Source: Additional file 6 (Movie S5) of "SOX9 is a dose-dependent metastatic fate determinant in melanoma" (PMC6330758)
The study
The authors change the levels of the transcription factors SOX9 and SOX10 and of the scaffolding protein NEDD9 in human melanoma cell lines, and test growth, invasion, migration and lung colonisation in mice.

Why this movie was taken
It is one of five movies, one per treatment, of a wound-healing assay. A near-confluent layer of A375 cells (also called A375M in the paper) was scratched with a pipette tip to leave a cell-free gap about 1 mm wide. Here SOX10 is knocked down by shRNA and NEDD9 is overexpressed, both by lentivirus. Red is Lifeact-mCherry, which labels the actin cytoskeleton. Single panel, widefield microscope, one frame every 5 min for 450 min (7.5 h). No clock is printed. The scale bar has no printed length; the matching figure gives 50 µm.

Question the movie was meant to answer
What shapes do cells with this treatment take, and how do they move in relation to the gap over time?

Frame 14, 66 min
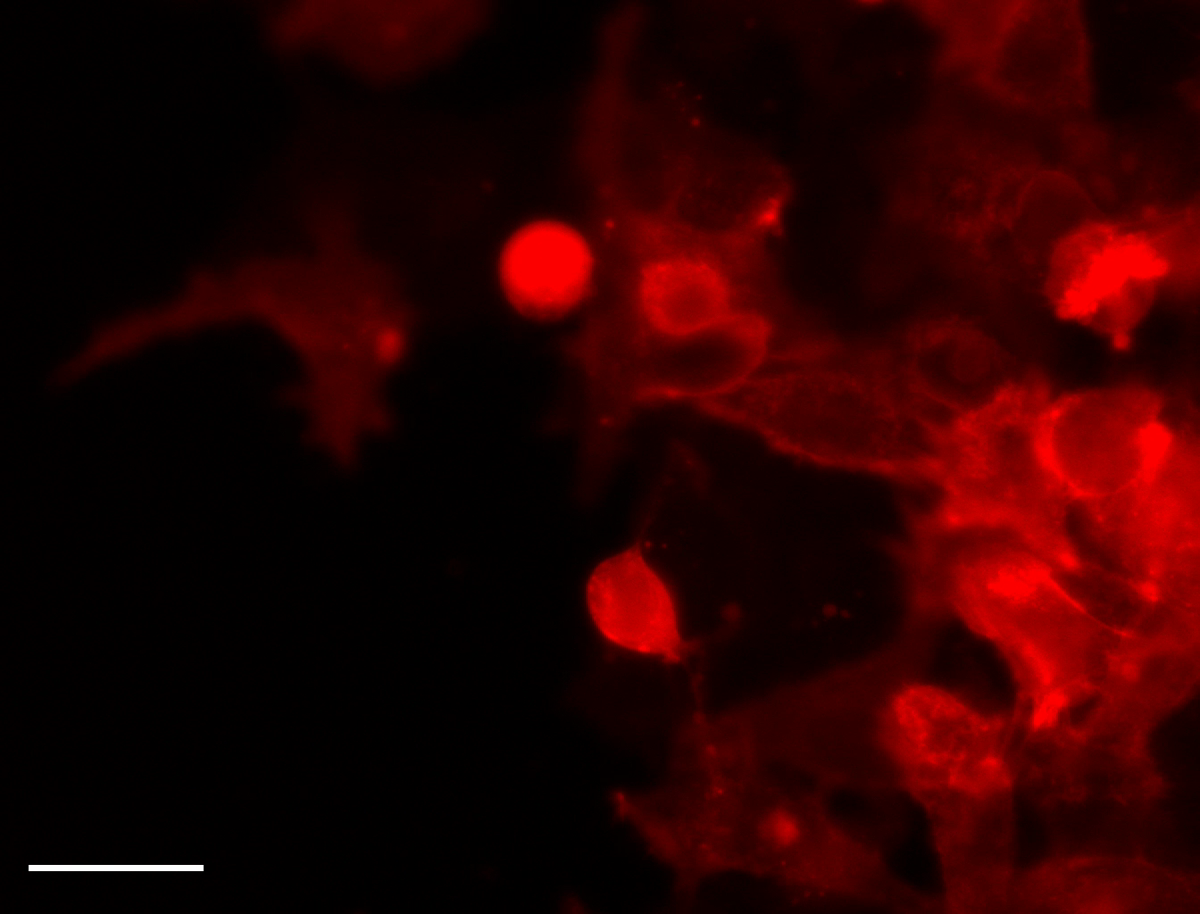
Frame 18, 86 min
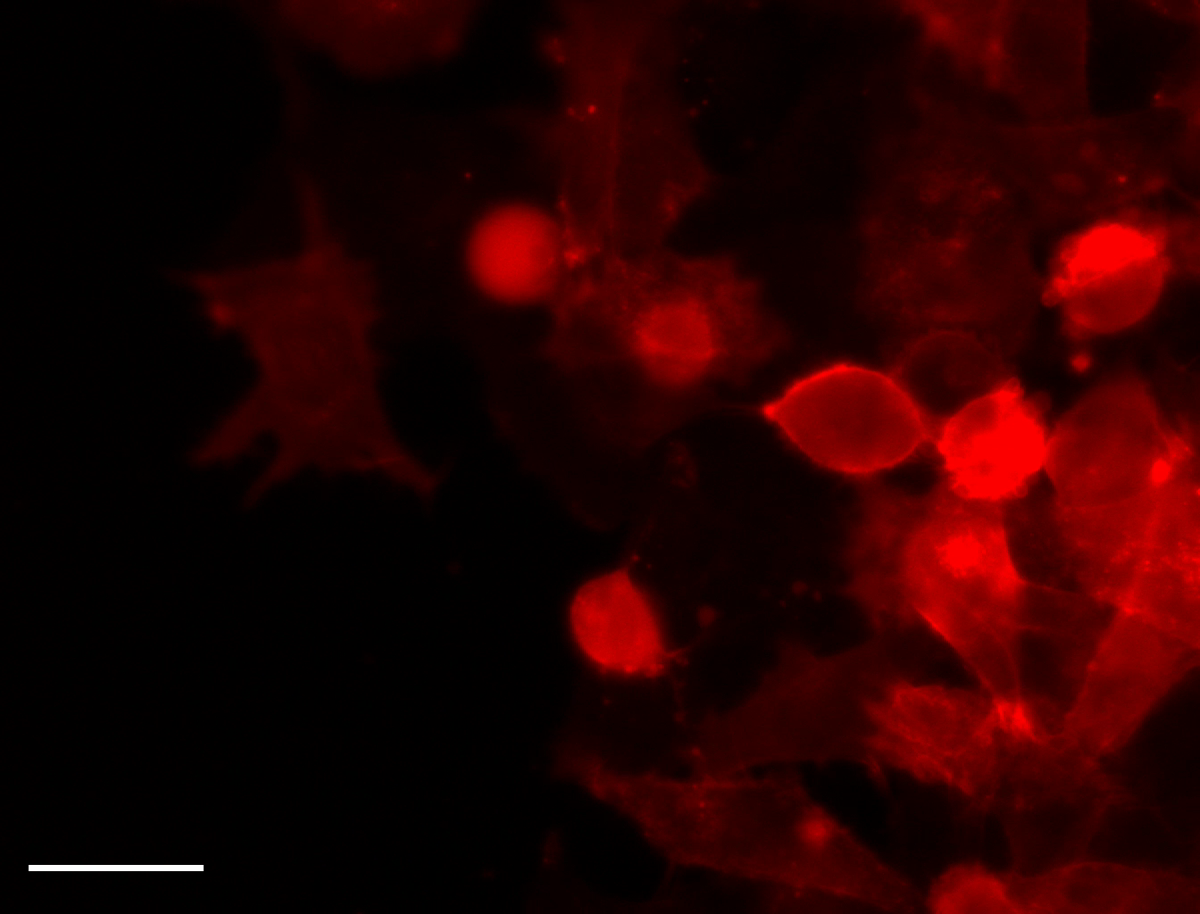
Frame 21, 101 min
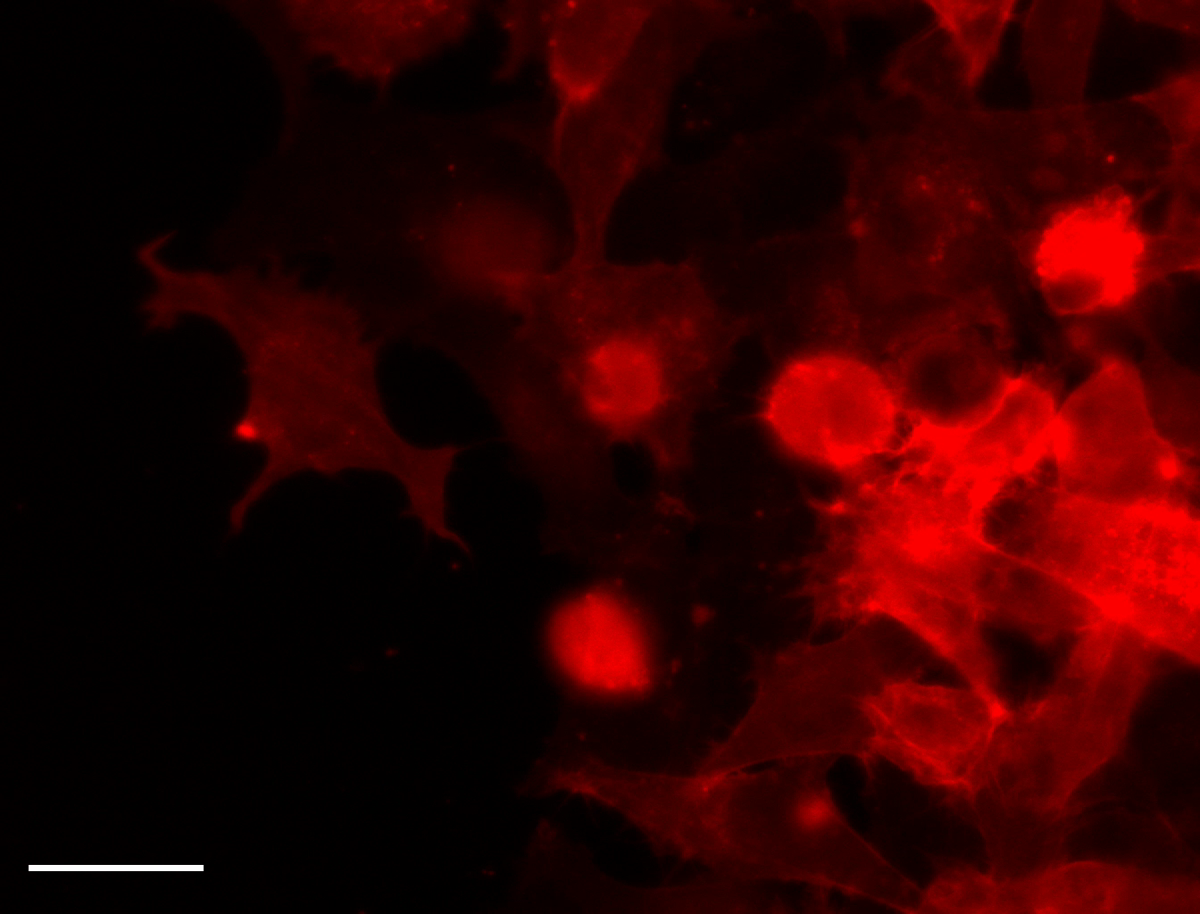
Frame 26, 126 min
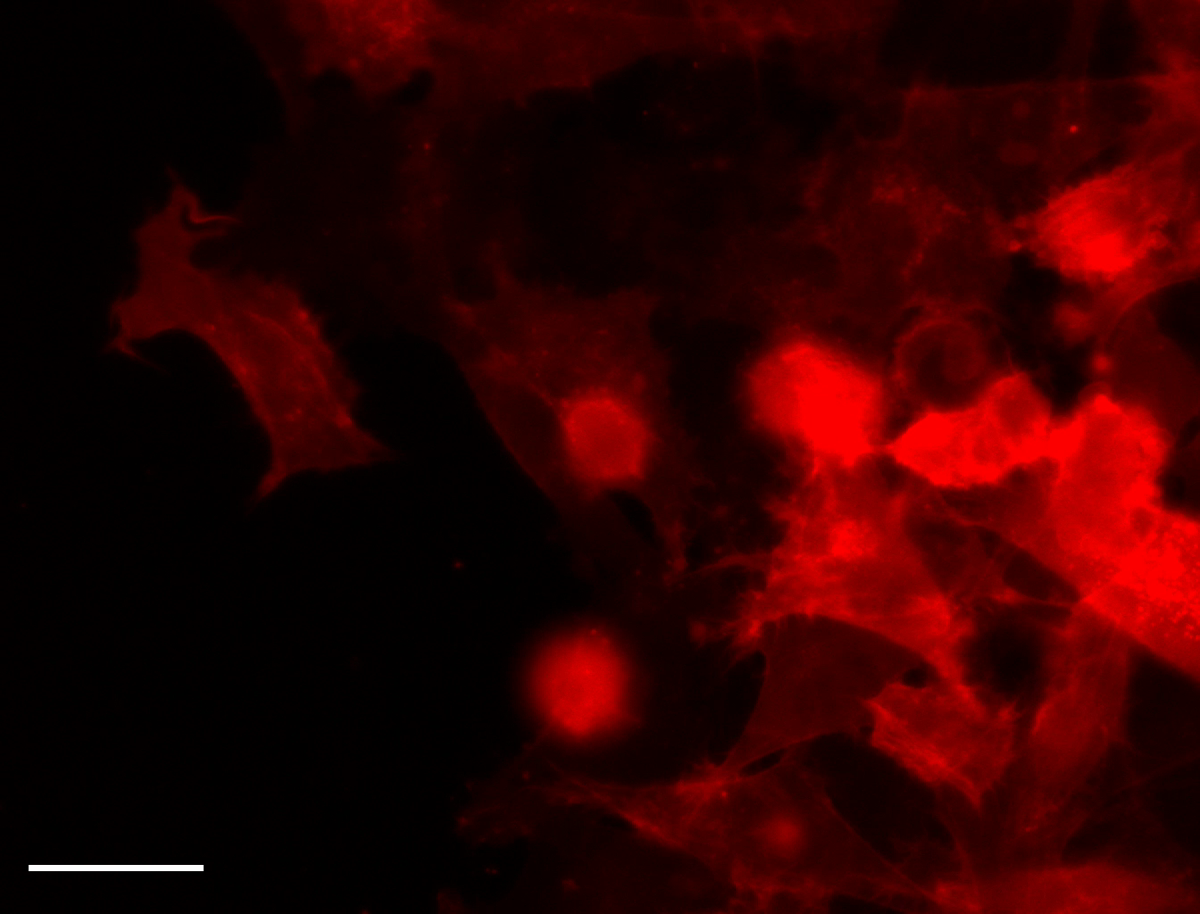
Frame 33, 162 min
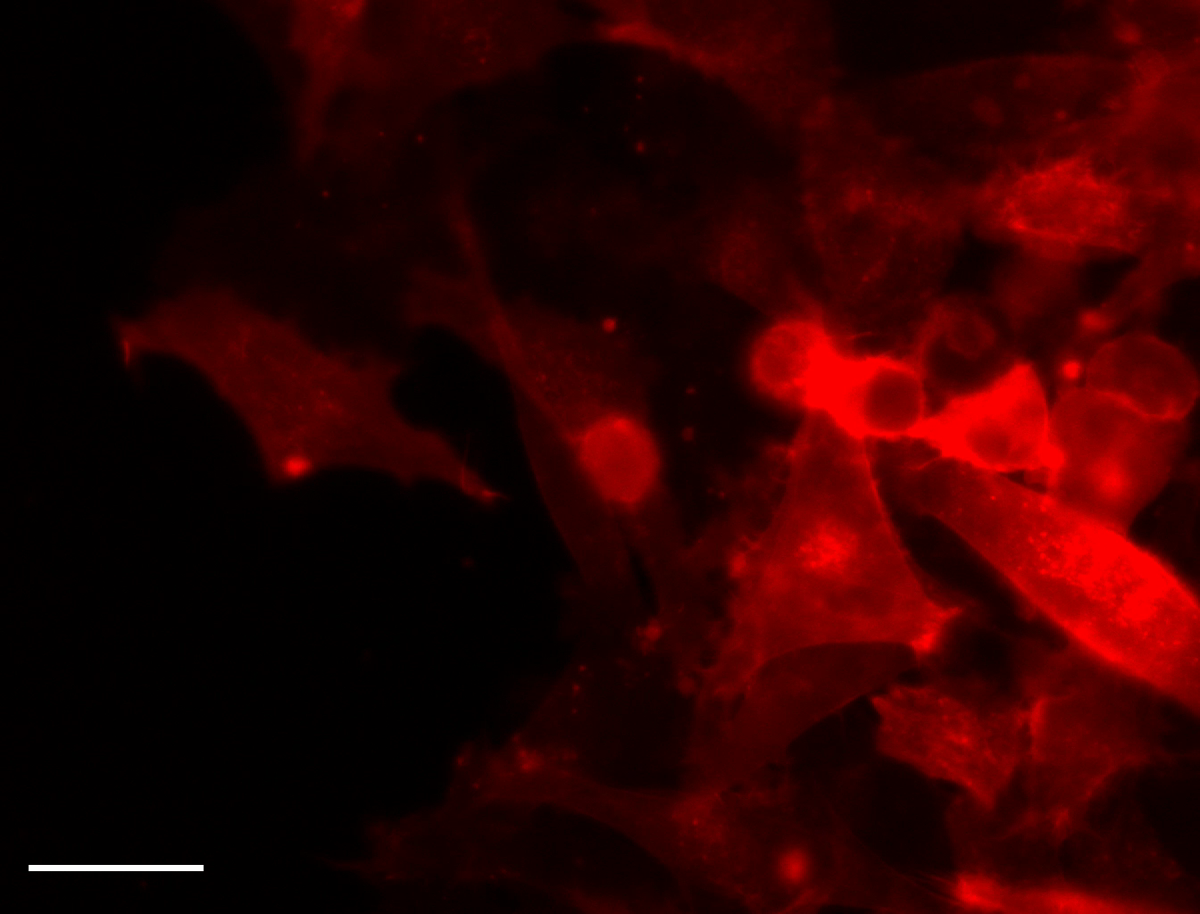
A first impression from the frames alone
Lobed cell may be a failed cytokinesis with see-sawing lobes rather than ordinary blebbing. Seen: the cell rounds at 76 min, is near spherical at 101-111, elongates by 126, and at 137-167 shows rounded lobes either side of a Lifeact-rich middle. The lobe on the gap side shrinks (roughly 27 to 16 µm across) while a dark-centred lobe on the other side grows (roughly 12 to 20 µm between 152 and 167). By 177 both are gone and one compact ball remains. Known: rounding for about 45-60 min, then elongation and two poles exchanging volume around a contractile middle before regressing, is how cytokinesis looks when polar cortical tension is unbalanced. NEDD9 also has reported roles with Aurora A and in RhoA control of cytokinesis, and its excess has been linked to cytokinesis defects. Inference: extra NEDD9 could cause abortive divisions, giving a binucleate cell and helping explain why no daughters are seen. The notes favoured large blebs, and nothing here shows chromosomes.

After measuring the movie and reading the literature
A dividing-looking melanoma cell may fail to split
One melanoma cell rounds up much as dividing cells in the control movie do, pushes out two opposite lobes of which one shrinks while the other grows, and draws back into a ball; this could be a failed division, but blebbing or a hidden daughter cannot be excluded because no chromosomes were labelled.

No test that could prove a failed division can be run here: there is no chromatin label, no depth, and one cell. What follows concerns that one cell.

The event is real. A flat cell behind the wound edge compacts between frames 15 and 16, becomes a lens, and is a sphere until frame 25. It elongates, with a dim lobe toward the gap, a saturated actin-rich middle and later a second dim lobe. The gap-side lobe falls from 23 to 16 um between frames 29 and 34; the far lobe rises from 13 to 23 um between frames 31 and 34. Both are opposed in only four frames. At frames 36-37 one ball remains. The first reader stopped there, but lobes return from frame 38 and the body moves away from the gap.

Is it a division? In the scramble movie, two cells round and furrow; one gives two daughters, and the other furrows as the movie ends, about 45 min after compacting in a single step. Our cell has similar timing (about 50 min) and size (about 36 um). That favours mitosis. In the SOX10 knockdown plus SOX9 movie, one cell furrows, keeps a broad actin-rich middle, loses the furrow and spreads as a single cell. Furrow regression therefore occurs at least once in this experiment.

Several results go the other way. Our cell never shows a narrow furrow. Returning lobes fit large blebs. The far lobe turns into a dim polygon at frame 35, and the ball has about 0.57 of the sphere's volume if both are round, so a daughter may have separated unseen. I put failed cytokinesis at 0.40, blebbing at 0.30 and a hidden or unequal division at 0.22.

The source paper does not discuss division in these movies. Its Fig. 8 gives lower active RHOA in both the NEDD9 and SOX9 rescue treatments; this could weaken a furrow, which is inference, but it could equally weaken blebs. One touching pair of nuclei among about five cells in the NEDD9 panel is an anecdote. The supplement has nothing on division.

The nearest paper I opened says that unequal pressure between the two halves makes cytokinesis fail. A paper titled on HEF1, RhoA and M phase exists but could not be read. What is left is a possible new case of a known kind: one ambiguous cell and one regression, with no evidence that NEDD9 is the cause. Chromatin plus Lifeact at 1 min, and counts of binucleate cells in all five treatments, would settle it.

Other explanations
Non-mitotic large blebbing of a rounded, loosened cell: about 0.30. For: dim round lobes with thin rims, return of lobes after f38, displacement of the body, blebbing round cells in the SOX10 KD movie. Against: mitosis-like size and timing; lower active RHOA in this treatment.
Completed, unequal or hidden division: about 0.22. For: abrupt change of the far lobe into a flat dim polygon at f35, and a ball of about half the volume. Against: the dim region cannot be told from underlying cells; no second daughter could be followed; no narrow furrow.
Second cell or vacuole, or another cause: about 0.08. For: a dim round neighbour with an inner ring touches the far lobe. Against: that neighbour is separate throughout f30-41, and the lobe grows out of the bright body.
Saturation or focus: explains the filling of the sphere at f21, not lobes that change over many frames.

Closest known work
Nearest opened: PMC8065111, passages only. It states that unequal pressure between the two halves destabilises the furrow and makes cytokinesis fail, and shows polar blebs in anaphase. Same: poles and furrow in competition. Differs: HeLa cells with formin depletion; no melanoma, SOX10 or NEDD9.
PMC2941750, passages only: Smurf2 stabilises NEDD9 for Aurora A activation; suggests the two may act together in RhoA activation for cytokinesis. No lobes, no melanoma, no NEDD9 excess phenotype in what I read.
PMC1382310, 'Deregulation of HEF1 impairs M-phase progression by disrupting the RhoA activation cycle' (2006): the most relevant title, from the reference list of PMC2941750; could not be opened, so its content is untested here.
PMC4522647, PMC8253594, PMC8423822: not opened, abstracts only; leader blebs in confined cancer or melanoma cells, supporting the blebbing rival.
Left as new: at most one ambiguous cell and one furrow regression in A375 cells under these two treatments.

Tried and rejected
Splice or stage jump at f15-16: not supported. Correlation of lobe lengths: undefined, not used. Automatic area of the dark disc: threshold leaks from f33, not used. Sphere size in f21-25: contaminated by neighbours. Control neck widths: in scramble the neck falls from 27-29 to 9.7 um at f49 but reads 18.7-21.5 um at f50-52; in Movie S4 it falls to about 19 um at f36-37 and returns to 28 um at f43; f35 and f38 of Movie S4 fail. Neighbours merge into these outlines, so they only support what is visible. Fast compaction as proof of detachment: rejected, since a scramble cell that later furrowed did the same. A second Movie S4 cell, round about f16-39 (about 115 min): outcome unresolved, not counted. Dense search of SOX10 KD, NEDD9 KD and scramble: no further clear division; negative result is weak in the crowded movies.

